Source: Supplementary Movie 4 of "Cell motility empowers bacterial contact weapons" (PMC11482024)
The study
The authors combine computer models with Pseudomonas aeruginosa PAO1 experiments to ask how twitching motility, driven by Type IV pili, relates to contact dependent inhibition (CDI), a short-range weapon that delivers toxin to touching cells.

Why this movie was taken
To record cell movement in colonies started at different densities, for velocity measurement by particle image velocimetry. Wild-type attackers and CDI-sensitive mutants (CDI operon deleted), both motile, were mixed 1:1 on 1.5% LB agar. This is processed brightfield: bacteria appear white, and the two strains cannot be told apart. Four panels by starting OD600: 1.0 (top left), 0.1 (top right), 0.01 (bottom left), 0.001 (bottom right). One-minute clips with a frame every 2 s, taken every 30 min, are joined end to end, so time jumps between clips. The printed clock (h:min:s) runs from 00:30:00 to 14:00:58. Three panels are black by the last frame; this is presumably where their footage has ended. Scale bar at lower right; length not known here.

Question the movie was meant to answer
How do surface coverage and cell movement change over time at each starting density, and do the densities differ?

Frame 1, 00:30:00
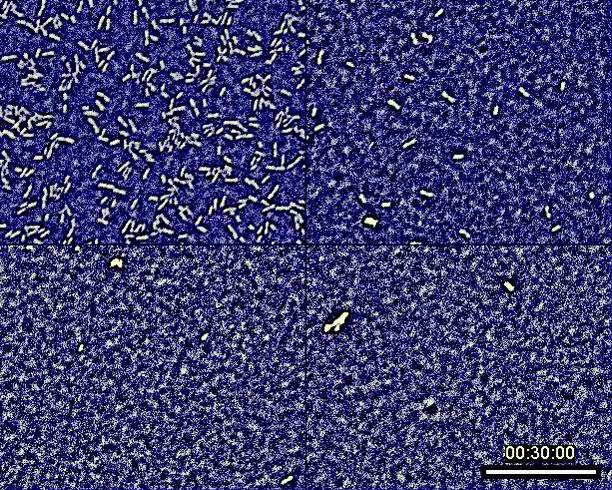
Pseudomonas aeruginosa rods, half armed with CDI and half lacking the whole operon, are sitting on agar about half an hour into the experiment, still mostly short of the crowding that would bring every cell into contact. In CDI systems generally, CdiB displays the long CdiA protein on the attacker's surface; CdiA delivers its toxin tip only into a cell it touches, and the immunity protein CdiI protects kin. Deleting the operon removes that protection. Both strains also twitch: Type IV pili extend, grip and retract, dragging the cell along and potentially bringing new neighbours into contact. Starting density sets how far apart founders lie, and so how much growth or movement is needed before they meet.

At OD 1.0, a couple of hundred rods lie in small clusters and short chains at mixed orientations, many already touching, with bare agar between them. At OD 0.1, about twenty cells are mostly isolated or paired. The two lowest densities hold only a few cells or small groups each, too few for this field to show their tenfold difference; the fine speckle there is probably contrast-enhanced agar texture, not bacteria. Some touching rods may be recent sisters. One frame cannot show movement, and strain identity and intoxication are not visible.

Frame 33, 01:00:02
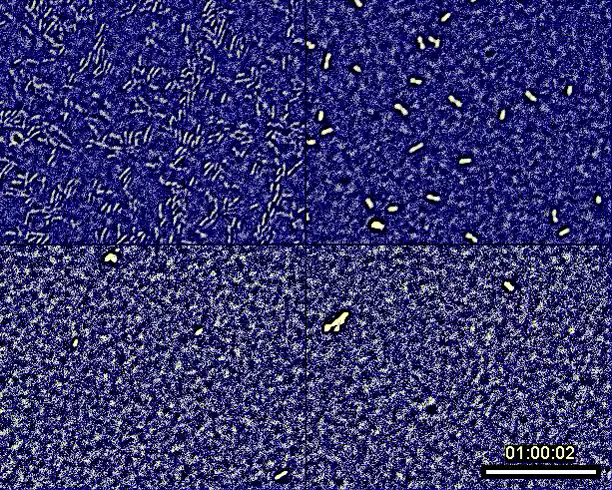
The densest population is already being rearranged in its first minute, probably by twitching. At OD 1.0, rods in several clusters slide and turn past neighbours and one end-to-end pair pulls apart; about seven percent of the rod area is vacated in 56 seconds, against under one percent at OD 0.1. Growth is far too slow for that, and drift or flow would not leave most rods in place while single ones move. By one hour the layout is unrecognisable: many rods lie side by side in small rafts and winding files, with bare agar still between them. Pili probably pull on neighbours as well as agar, and rods that meet would align along their sides, widening the contact available to CDI. Since the larger change fell between clips, flow in the drying inoculum film or a shifted field may also have contributed.

At OD 0.1 and 0.01, cells keep almost the same spacing and shift together, so this is field drift, not motility. The OD 0.001 cells stay put. Rods look thinner at OD 1.0, probably from focus, so coverage cannot be compared.

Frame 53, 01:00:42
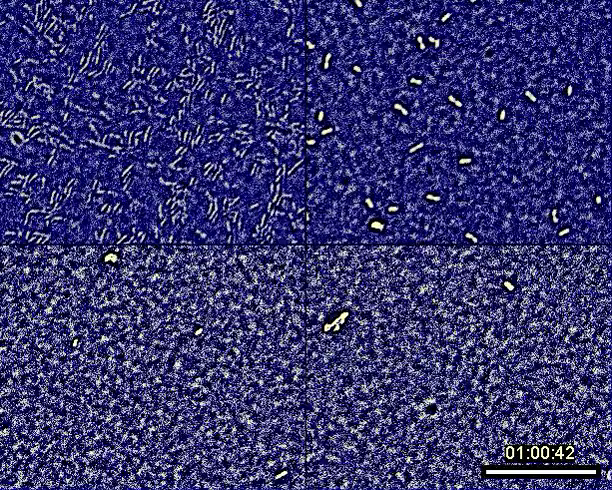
The sparse cells are still not twitching, and the dense population moves less in this clip than in its first minute, mainly through small local shuffles. In other work, active P. aeruginosa twitchers often cover a body length or more in this time. Yet at OD 0.1 the scattered rods keep their positions and angles, as do the few cells at the two lowest densities. They may not yet have enough working pili, since pilus production depends on the messenger cyclic AMP and its partner Vfr [PMC8787478], which are known to respond to surface contact, or the thin water film may pin lone cells to the agar.

At OD 1.0, most side-by-side rafts stay put, though some rods in the files change alignment, especially on the side next to the OD 0.1 panel. Focus limits tracing of single rods there. Together with the sliding seen half an hour earlier, this suggests twitching that is intermittent and local. Stable rafts would keep the same neighbours in CDI range.

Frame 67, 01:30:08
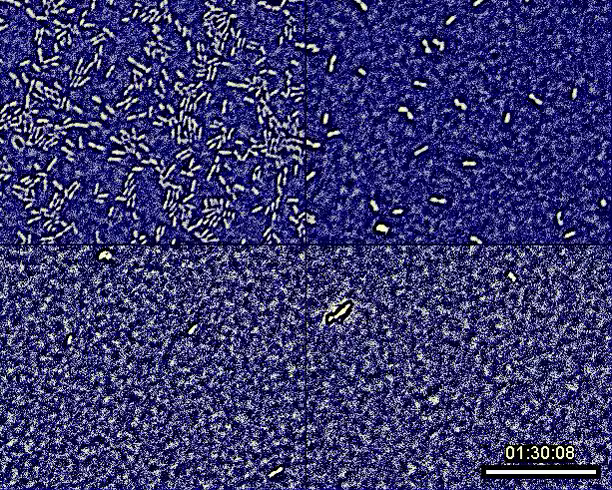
The sparse founders are now growing, though still not twitching, at ninety minutes. At OD 0.1 several rods have lengthened by roughly a fifth since the first clip and one has kinked in its middle, as dividing cells often do, while one thin rod nearby has not lengthened at all, so focus alone does not explain the gain. Lag is therefore probably ending in many founders and persisting in at least one. Their spacing is unchanged apart from field drift, and isolation still keeps most of them beyond CDI reach. The few cells at the lower densities hold their places too.

At OD 1.0, the broad pattern of rafts and files partly survives the half-hour gap, including a raft near the upper edge and a ring-like group at the outer edge, while the finer arrangement of rods differs. Intermittent twitching and early growth could both cause such local changes; the few seconds of this clip show no clear motion. Rods have regained their width, supporting defocus earlier, so their apparent gain in coverage is not evidence of growth.

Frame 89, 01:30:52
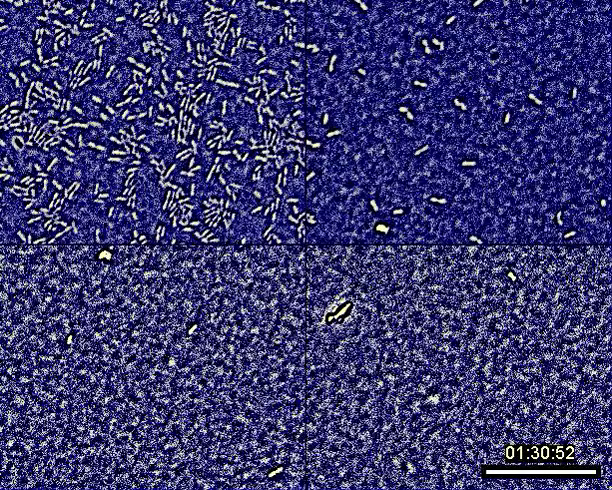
The densest population is moving within the clip, while the sparse cells still are not. At OD 1.0, rods in the middle of the field and toward the OD 0.1 side change neighbours and angles over 44 seconds, and some loose files regroup into side-by-side rafts. The raft near the upper edge and the ring-like group at the outer edge stay in place. As in the first minute, this patchy movement argues against field drift or bulk flow, and it is too fast for growth, so twitching is the likeliest cause.

At the three lower densities, cells hold position and angle, so movement so far appears only where cells are crowded. Crowded rods can probably pull on one another or share a wetter film that eases sliding, while lone cells stay pinned. Changing neighbours would bring attackers and sensitive cells into new CDI contacts, though neither strain nor killing is visible here.

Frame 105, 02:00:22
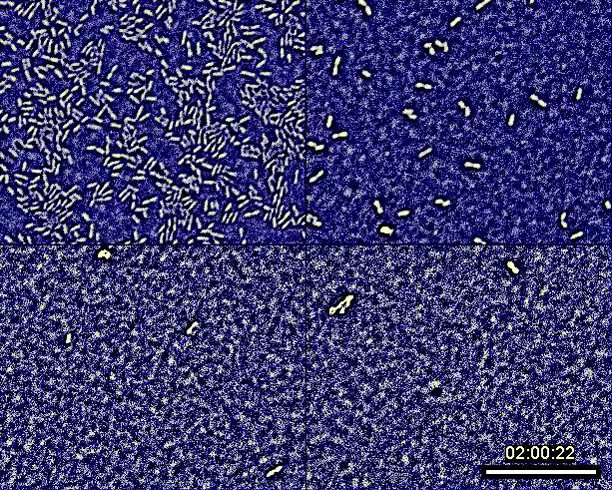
The densest population has become more crowded and has reorganised, probably through early growth combined with twitching. At OD 1.0, more rods now fill the field, linking rafts and files into a branching layer with smaller patches of bare agar. The ring-like group and upper raft that lasted through the previous clip are no longer recognisable. Division would add cells while pili redistribute them, but cells arriving from outside the field could also raise the count. Within the first seconds of this clip, some rods shift locally while packed patches largely hold, so movement remains uneven. Fewer cells now lie beyond CDI reach of a neighbour.

The sparse founders still keep their sites, so they are not twitching, but they are now beginning to divide. The OD 0.1 founder that had kinked is now two short rods lying offset side by side, another near the inner edge is lobed like a small group, and many others are longer with clear waists, as expected of cells building division septa. The thin rod that was not growing still has not lengthened.

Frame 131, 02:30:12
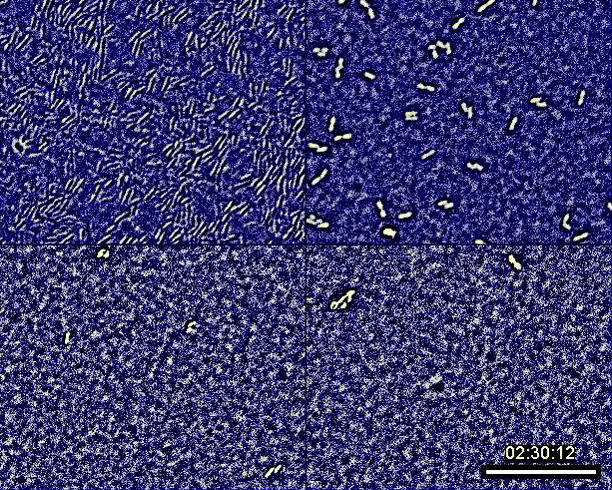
Division is spreading among the sparse founders, still without twitching them away. At OD 0.1, rods keep their overall spacing, but the offset doublet has drawn up into two short rods lying side by side, a neighbouring pair has become a cluster of about four, and other rods have kinked in their middles. At OD 0.01, two rods now look like doublets. This fits the waists seen earlier being septa, with daughters folding alongside each other. Such first contacts are probably between sisters of the same strain, so they give CDI no new target.

At OD 1.0, rods moved more through the last clip than in any before it, and by this one they form a nearly continuous mosaic of aligned patches, with the bare gaps smaller. Growth probably filled the gaps while crowding and twitching aligned the rods, putting most cells in CDI range of several neighbours. Defocus again thins their outlines, so exact coverage and single-cell movement are uncertain.

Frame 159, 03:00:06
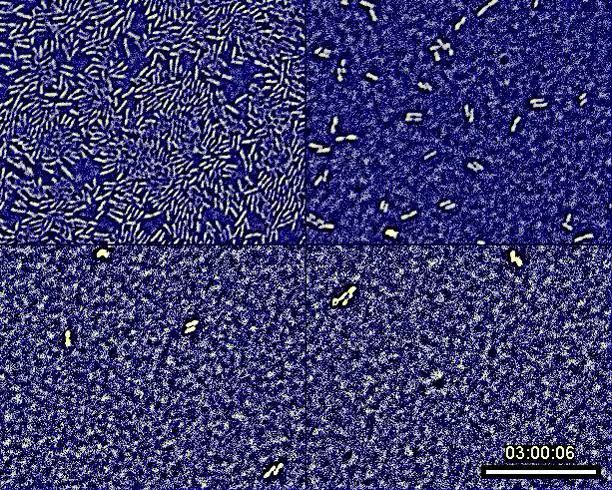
The sparse founders are now turning into small sister groups, and they still do so without leaving their sites. At OD 0.1, the side-by-side pair has lengthened, and several single or kinked rods now resolve as two parallel short rods. The doublet at OD 0.01 is also a clear parallel pair. The lone rod at OD 0.001 is about half again as long as at the start and looks split and offset, while the isolated pair near it has not lengthened. Daughters probably slide alongside each other as they elongate, held by adhesion and the thin water film. Through the last clip these cells kept their places, so growth, not twitching, is spreading them, and most founders remain beyond CDI reach of other lineages.

At OD 1.0, rods fill most of the field in short, differently angled patches, putting most within contact range of several neighbours. Several bare pockets remain between the patches.

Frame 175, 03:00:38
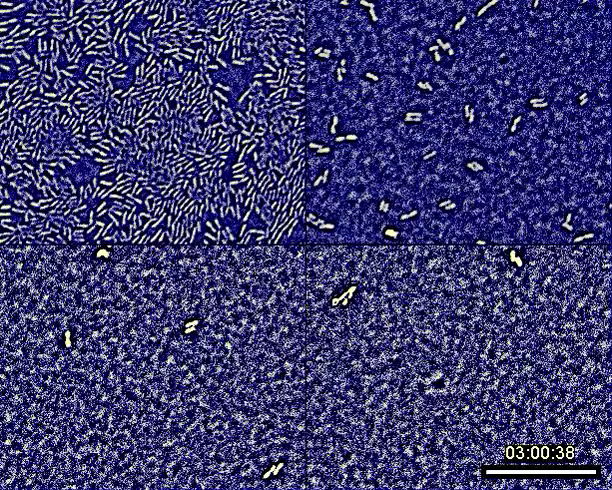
The densest population is rearranging within half a minute, probably by twitching, while the new sister groups at lower densities stay put. At OD 1.0, rods slide and turn past one another a little at a time throughout the 32 seconds, so alignments change within many patches and along the lower edge. Even fast growth would lengthen a cell by only a percent or two in this time, so growth cannot explain it. The larger bare pockets persist even as some rods along their rims shift, which argues against bulk flow or field drift. Cells therefore mostly exchange places within the crowd instead of crossing open agar, perhaps because neighbours offer pili a grip or a shared water film holds them together.

At OD 0.1, 0.01 and 0.001, pairs and small groups keep their positions and angles, so their separate lineages still do not meet. Only the dense mixture is refreshing neighbours, giving attackers chances at new CDI targets, though strain and toxin effects remain unseen.

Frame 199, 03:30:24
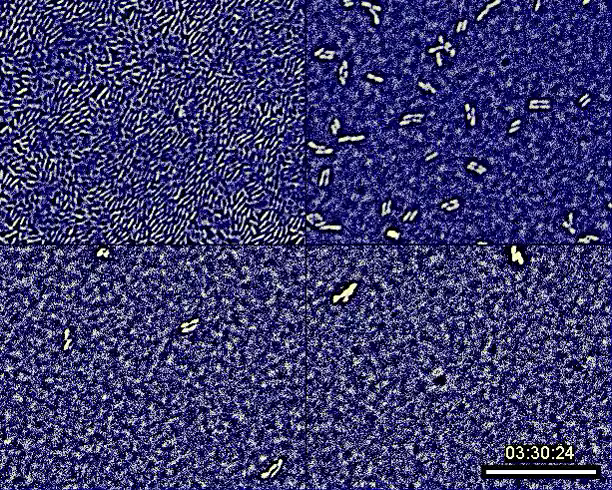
Growth has closed most of the dense population into a crowded layer, while the sparse lineages are only lengthening their first daughters. At OD 1.0, rods now occupy the bare pockets that persisted through the previous clip and form small, closely packed patches facing different ways. Division probably supplied the cells, with pushing and twitching moving them into the gaps, though the closing fell between clips. Over the next 24 seconds many local alignments change, nearly as quickly as half an hour before, so crowding has not frozen the cells, although single rods are hard to follow. Nearly every cell should now have neighbours within CDI reach, and mixing depends on swapping places within the crowd.

At OD 0.1, several parallel sisters are longer, and two more founders resolve as side-by-side pairs, yet all keep their sites and angles. One rod remains single and no longer than at the start, suggesting lag varies between cells. The groups at OD 0.01 and the dividing founder at OD 0.001 also enlarge in place, while the isolated pair at OD 0.001 does not, so lineages remain separated and contacts are probably still mostly between sisters.

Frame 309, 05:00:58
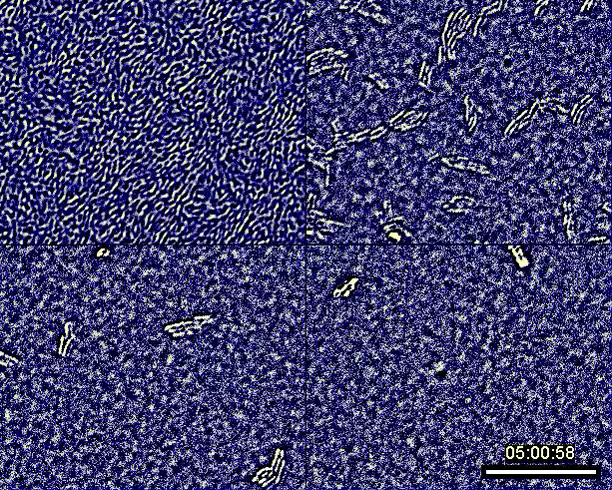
Growth is now carrying sparse lineages into one another, bringing the first likely contacts between strains at OD 0.1. Sister pairs there have become rafts of roughly four to eight rods, sliding lengthwise into slender groups. Several have joined end to end into chains, and one raft has reached the lagging rod, still single and short. With a 1:1 mix, about half of such meetings should pair attacker with sensitive cells, at the raft edges. One small group shifted about a body length to join its neighbours between clips, perhaps pulled by pili or water-film tension, but rafts barely move within clips.

At OD 0.01, groups lengthen in place and one enters at the field's edge. At OD 0.001 the founder near the upper edge has become a small group of short rods, partly hidden by drift of the field, while the isolated pair has not grown since the start.

At OD 1.0, cells form a continuous layer whose aligned patches keep changing within clips through 04:30, so closing the surface did not at once stop twitching; by this clip the changes are somewhat slower. Continued division probably packs cells tighter, but blurred outlines, from defocus or stacking, hide single rods.

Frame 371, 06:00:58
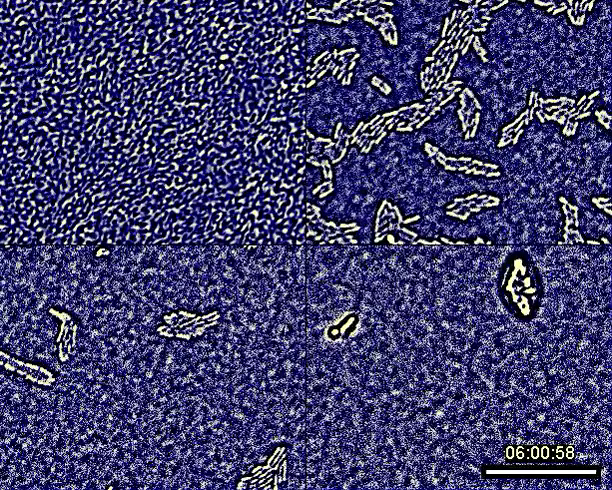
Growth is now knitting the OD 0.1 lineages into a connected network, so more cells there are likely to meet the other strain. The two largest rafts, separate at 05:31, have joined by 06:00, and groups near the OD 0.001 side have fused into a branching band. These joins fell between clips; within clips whole rafts barely move, so division and end-to-end pushing probably did most of the work, with water-film tension perhaps pulling groups together. Rods inside the largest raft do begin to shift a little against one another at 06:00. One short, isolated group has hardly lengthened while other rafts enlarged; with no neighbour touching it, persistent lag explains this more simply than current CDI.

At OD 0.01, groups widen and lengthen but remain separate. At OD 0.001, both groups and a nearby speck shifted together, so that is drift; the larger group, previously cropped by the edge, does expand between 05:31 and 06:00.

At OD 1.0 the closed layer has slowed sharply: its pattern, still largely rearranged within a minute at 04:30, mostly persists through the clip by 06:00, at about a ninth of the speed at 03:00. Packing, stacking or spent nutrients could each slow twitching. Rods also look shorter and less aligned, perhaps from stacking or tilting; defocus could mimic that and hides movement of single cells.

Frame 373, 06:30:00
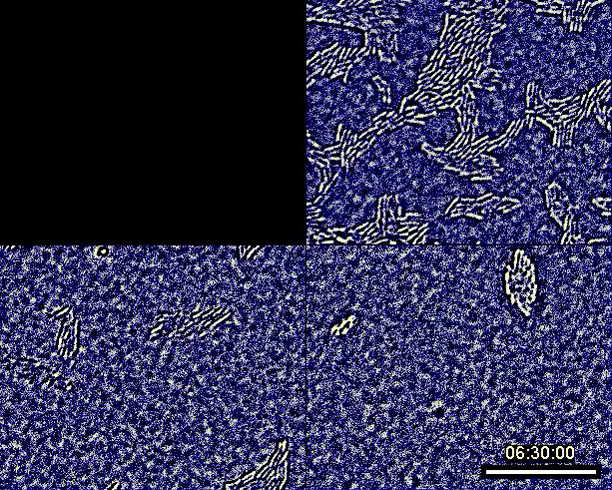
Growth, probably helped by some twitching or water-film tension, has turned the OD 0.1 rafts into a network spanning much of the field. Since 06:00:58 the central raft has roughly doubled in width, and the slender raft beside it has become a bridge to the lower raft, which now also meets the branching group on its far side. These joins fell between clips. Inside the large raft the rods lie in aligned rows, so an attacker's flank can touch a neighbour along its length, but sensitive cells are probably exposed mainly at seams where lineages meet.

The short, isolated group that had hardly grown is now longer and bent, resolving into several rods. This supports delayed growth over CDI arrest for that lineage.

At OD 0.01, groups elongate, two nearly meet, and another enters at the field's edge. At OD 0.001, the larger group widens slightly and shows more rods, though sharper focus contributes. Both densities still keep mostly separate lineages. The OD 1.0 footage has ended, so its black panel says nothing about its cells.

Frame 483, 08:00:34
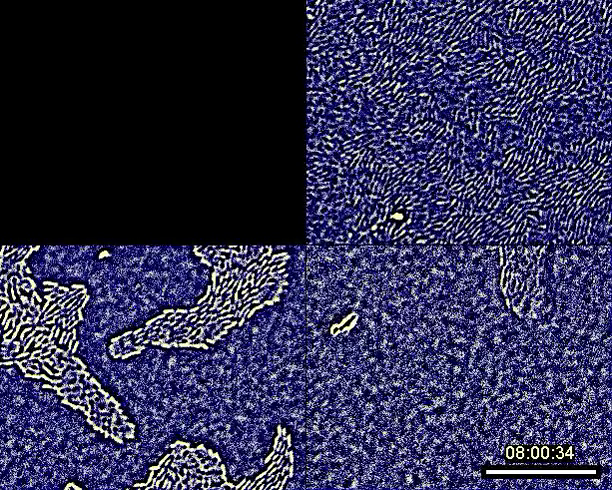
Twitching has spread across much of the OD 0.1 population. Within the 06:30 clip rods inside the large raft already slid against one another, the bridge thinned and kinked, and the link to the branching group broke, changes that growth could not make in a minute. By 07:00 many rods had loosened from their rows and were sliding and turning within 40 seconds, while the raft toward the outer edge largely held. By 07:30 rods at mixed angles filled most of the field and changed places fastest, and by 08:00 they form a closed layer of small aligned patches that moves at less than half that speed. Growth supplied cells, perhaps with arrivals from outside the field. Crowding may let pili grip neighbours or create a wetter, freer film; in a model of twitching rods, collective motion appears only above a critical coverage [PMC7330051]. Attackers should now meet sensitive cells throughout the mixture instead of mainly at lineage seams, though killing remains unseen.

At OD 0.01, growing rafts widen and fuse between clips with little movement inside them until 08:00, when rods of the raft at the outer edge begin to slide and close a gap beside their neighbours. At OD 0.001, the larger group expands past the field's edge and the smaller hardly changes. Motility thus begins later in sparser populations, suggesting a link to local crowding rather than age alone.

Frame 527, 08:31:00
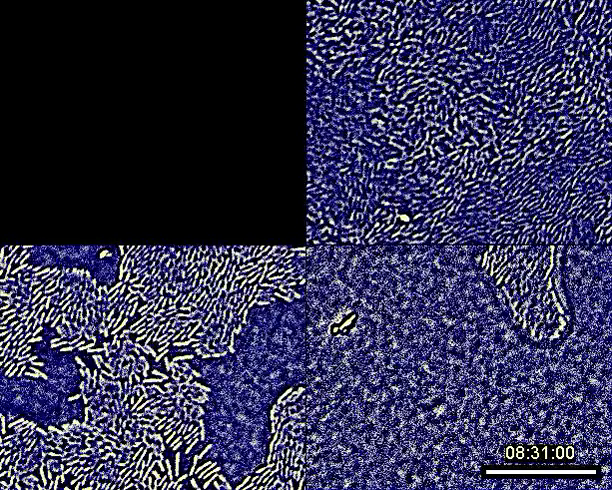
The OD 0.01 population has entered its own twitching phase, about ninety minutes after OD 0.1 did. During the 08:00 clip rods in the raft at the outer edge slid past one another and opened and closed gaps within a minute, though most raft outlines held. By 08:30 the rafts have fused into a network covering most of the field, with loosened rods and a fringe pointing onto bare agar. Over the next minute, rods along the bridge joining the rafts slide and turn, and a bare notch opens where cells had been. Growth cannot open gaps that fast, so pilus pulling is likely. Division probably added much of the cover between clips, with spreading and arrivals contributing. Few cells leave the crowd, suggesting they need neighbours or a shared water film to move. Lineages that met only at seams can now mix, giving attackers new targets.

At OD 0.001, the large group widens and lengthens but stays compact, while the small one hardly changes. The OD 0.1 layer stays closed and keeps rearranging. This third onset, again after rafts grow large, strengthens the link to local crowding.

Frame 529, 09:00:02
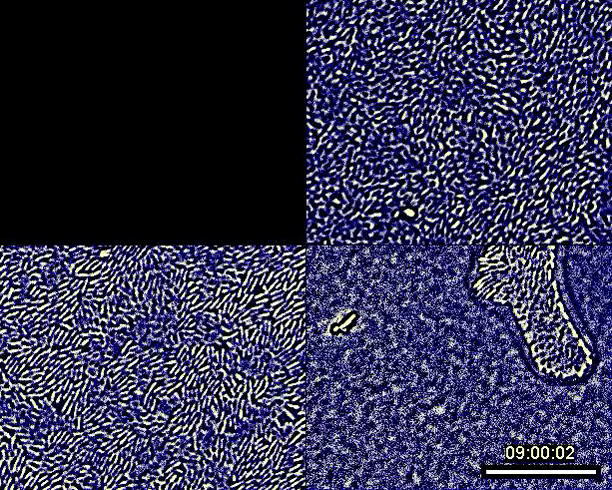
The OD 0.01 population has closed into a continuous layer, probably because twitching cells spread newly divided rods over the remaining agar. The bare bays at 08:31:00, perhaps a quarter of the field, are filled half an hour later. A stationary speck at the upper edge rules out a shifted field. About half a doubling could supply that cover, but growth alone would probably have kept the rafts' compact rows. Instead, small patches of rods lie at many angles where raft edges had been, as expected if pili had pulled lineages apart and mixed them. Attackers there probably now have sensitive neighbours across the layer. Closure comes about an hour after OD 0.1.

At OD 0.001, the large group's tip advances several body lengths as a compact front, so growth and pushing probably still dominate. The isolated pair barely changes, suggesting dormancy or damage. In the OD 0.1 layer, rods look shorter and dot-like, perhaps from stacking or tilting, though defocus could mimic this.

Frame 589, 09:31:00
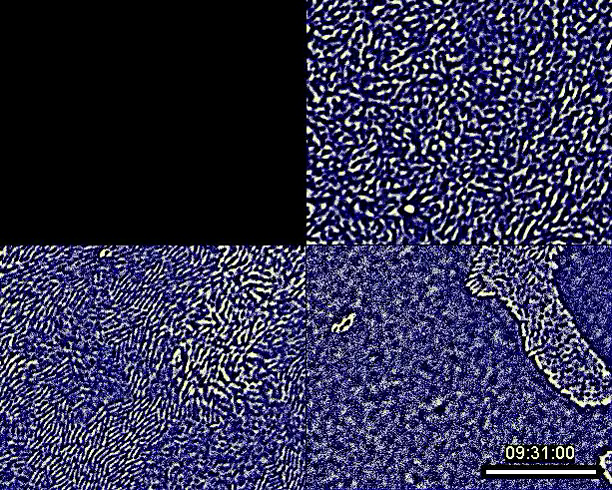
The freshly closed OD 0.01 layer moves faster than any layer so far and then quickly slows. At 09:00 most of its rod pattern is replaced within about four seconds, consistent with twitching cells having many neighbours to pull on but still some room; by 09:30 the same change takes several times longer as division packs them, though closure has not stopped movement. Attackers should meet new neighbours most often in that brief window. One broad patch now shows thicker, blurred rods and persists through the clip while its detail changes, possibly a second layer beginning or a local height difference.

The OD 0.001 lineage is still compact. Its tip pushes two or three body lengths farther in half an hour and crosses the field's edge, probably mainly by growth, and its margin hardly moves within either clip. Inside, however, rods now change places within a minute at 09:00 and more so at 09:30, probably early twitching confined by the rim of aligned rods. Those inside look short and dot-like, perhaps tilted or stacked, though defocus could mimic this. A second group appears at the field's edge, so another contact front may soon form. The isolated pair still does not grow.

The OD 0.1 layer has coarser outlines and a pattern that shifts about four times more slowly than at its 07:30 peak.

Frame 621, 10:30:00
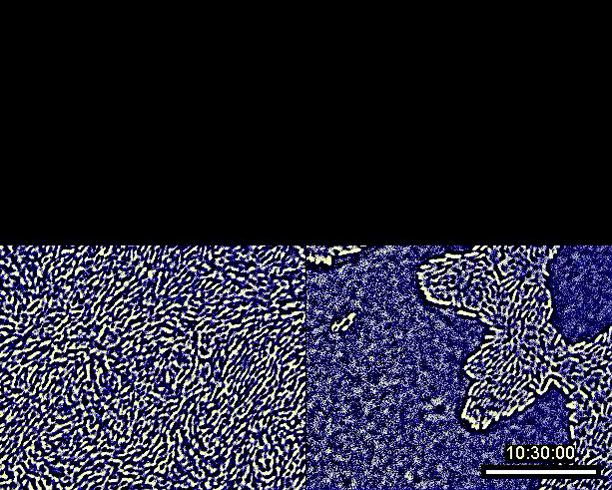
The OD 0.001 population's twitching, so far confined inside the compact group, is now reshaping it. At 10:00 the group was wider and its outer margin barely moved during the clip, yet rods across most of its interior changed places. By 10:30 it has thrown out blunt lobes and joined cells along the far edge, probably including the second group. A bare bay has opened where cells lay at 10:00. Growth would not vacate agar, and the unmoved isolated pair rules out a shifted field, so pili pulling cells together is likely, although water-film tension could contribute. Rods lie in curving files toward the junction, where separate lineages may now meet within CDI reach. Another group enters at the upper edge.

In the final OD 0.1 clip, many outlines persist with small local changes: the pattern moves about a seventh as fast as at 07:30, so the closed layer has slowed, although stacking or defocus hides single rods. The OD 0.01 layer has lost its distinct blurred patch and now looks coarser throughout, so the possible second layer has either spread or was only a focus difference.

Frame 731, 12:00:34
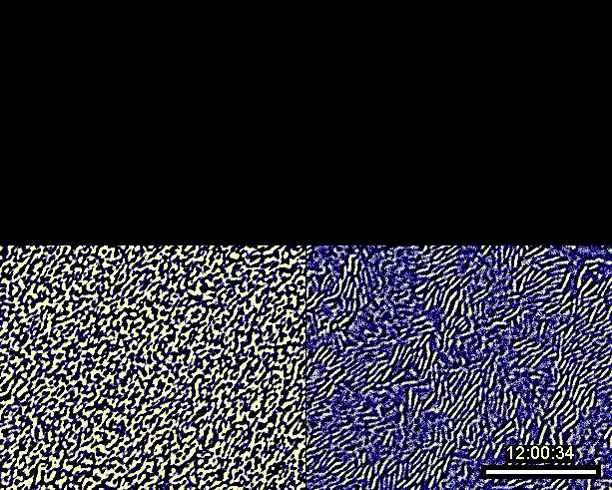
The OD 0.001 population has broken loose and is twitching freely, and this has helped carry it across nearly all the remaining agar. At 11:00, loose rods near the outer edge slide, turn and open new gaps within 40 seconds, too fast for growth. Cover rises from roughly a third at 10:30 to most of the field by 11:00, probably more than division alone could supply, so cells likely also stream in from outside. By 11:30 the bare bay is largely filled, and by 12:00 rods form aligned patches and exchange places so fast that most of the pattern changes within about four seconds. Fainter areas between them could be thin cover, tilted cells or defocus. Lineages can now mix, about two and a half hours after those at OD 0.01 loosened, but perhaps mostly near their borders: a companion fluorescence movie of this density still shows large single-strain territories at 11:00 and 12:30.

The non-growing pair apparently stays put as the crowd engulfs it, suggesting dead or firmly stuck cells.

The OD 0.01 layer loses its rod outlines, consistent with stacking or defocus, while its pattern slows to less than a tenth of its 09:00 speed.

